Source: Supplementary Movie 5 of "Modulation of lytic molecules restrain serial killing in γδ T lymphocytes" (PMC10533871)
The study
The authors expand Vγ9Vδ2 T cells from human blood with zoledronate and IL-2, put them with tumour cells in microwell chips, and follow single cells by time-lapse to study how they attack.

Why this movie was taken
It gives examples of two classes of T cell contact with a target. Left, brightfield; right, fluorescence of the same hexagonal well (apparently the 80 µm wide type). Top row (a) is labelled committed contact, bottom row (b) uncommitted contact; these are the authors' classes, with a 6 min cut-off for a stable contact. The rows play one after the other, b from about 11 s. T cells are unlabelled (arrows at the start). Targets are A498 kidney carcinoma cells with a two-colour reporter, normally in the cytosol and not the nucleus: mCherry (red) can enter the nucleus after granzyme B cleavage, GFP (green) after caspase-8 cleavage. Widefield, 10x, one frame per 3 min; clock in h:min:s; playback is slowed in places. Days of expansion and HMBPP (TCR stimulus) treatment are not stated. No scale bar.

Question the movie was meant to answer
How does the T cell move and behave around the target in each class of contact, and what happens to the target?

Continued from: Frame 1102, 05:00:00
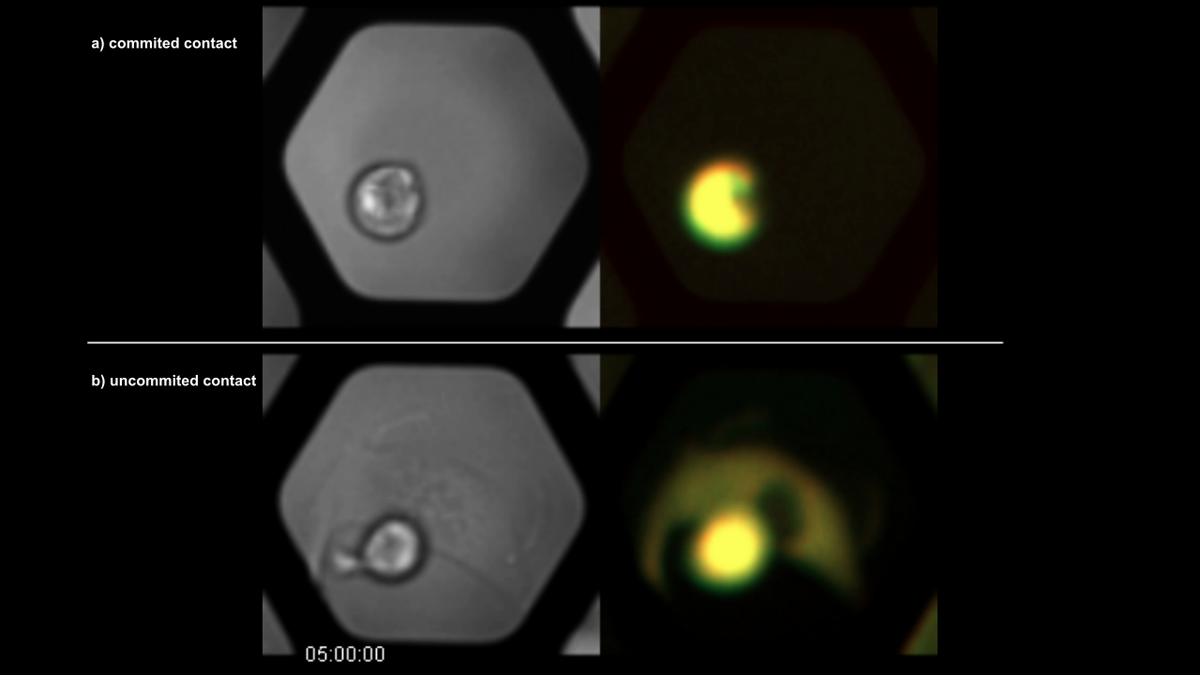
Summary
Vγ9Vδ2 T cells crawl over tumour cells and weigh TCR and stress-receptor signals; strong activation normally stops them and directs perforin–granzyme or death-receptor killing.

In the committed well, the T cell crawled for about 18 min, rounded up on the target's lamella by 21–24 min and stayed. The target's nucleus began to fill with both fluorophores at 27 min, the cell visibly contracted by 33 min and was a ball by 39 min. The T cell remained attached, was drawn in and bulged out again, and sat in a pocket by 2:00.

In the uncommitted well, the T cell kept crawling and pausing, travelling about 300 µm or more by 3:09 between two spread carcinoma cells. From about 3:00 it slid along the lower target's edge. That target's nucleus filled with both fluorophores from 3:09 to 3:27, its lamella vanished at 3:27–3:30 and it was a ball by 3:39. The T cell, for a while identifiable only as a probable lobe, then moved around the ball, left it at 4:39, touched the neighbour's tail at 4:42–4:45 and was back at 4:48. The neighbour contracted at 4:30–4:33 but respread.

Neither ball respread, divided or lost its reporter within about 81 min.

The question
Partly answered. T cell behaviour is fairly clear: the committed cell stops, spreads and holds one site (24–33 min, then 39 min–2:00), whereas the uncommitted cell keeps moving, even during contacts longer than 6 min (3:00–3:24), and circles, leaves and revisits the collapsed target (3:45–5:00). One target collapses in each well (33–39 min; 3:27–3:39), so a stable stop does not appear necessary for collapse; the authors' own legend calls both events kills. The second uncommitted target stays spread with a dark nucleus. The route is not shown: before each collapse the nucleus fills with mCherry and GFP almost equally, unlike the mCherry-only rise in the authors' granzyme B example, so thickening cytosol, or cleavage of both reporters, is more likely than granzyme B or caspase-8 alone. Afterwards saturation hides both nuclei, and no marker reports death itself. With one well per class, cause and frequency remain open.

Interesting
1. The uncommitted target collapsed beside a moving T cell. This could mean killing on the move or summed sublethal hits, which in mouse killer T cells add up if they follow within about 50 min (PMC8410835); moderately likely, though spontaneous or mitotic rounding remains possible. Test with calcium and membrane-integrity dyes, perforin or FasL/TRAIL blockade, and wells without T cells.

2. The committed T cell came to sit in a pocket after repeated drawing in and bulging out (1:15–2:00). It may push in with actin or be wrapped by the target; killer lymphocytes can enter tumour cells and die there (PMC3824662). The pocket is fairly certain, enclosure is not. Similar notches beside T cells appear in the authors' Movies 1 and 3, so it may be common. Test with a labelled T cell, a target membrane marker, confocal stacks and actin or ROCK inhibitors.

3. The uncommitted T cell returned to the ball, while the neighbour it touched survived to 5:00. Collapse may expose attractive ligands, or the neighbour may have fewer activating ligands or the T cell fewer granules left; mouse killer T cells also keep engaging dead targets (PMC8410835). The return is clear; the reasons are guesses. Test with labelled T cells, degranulation reporters, butyrophilin and NKG2D-ligand staining, and fresh T cells added to surviving neighbours.

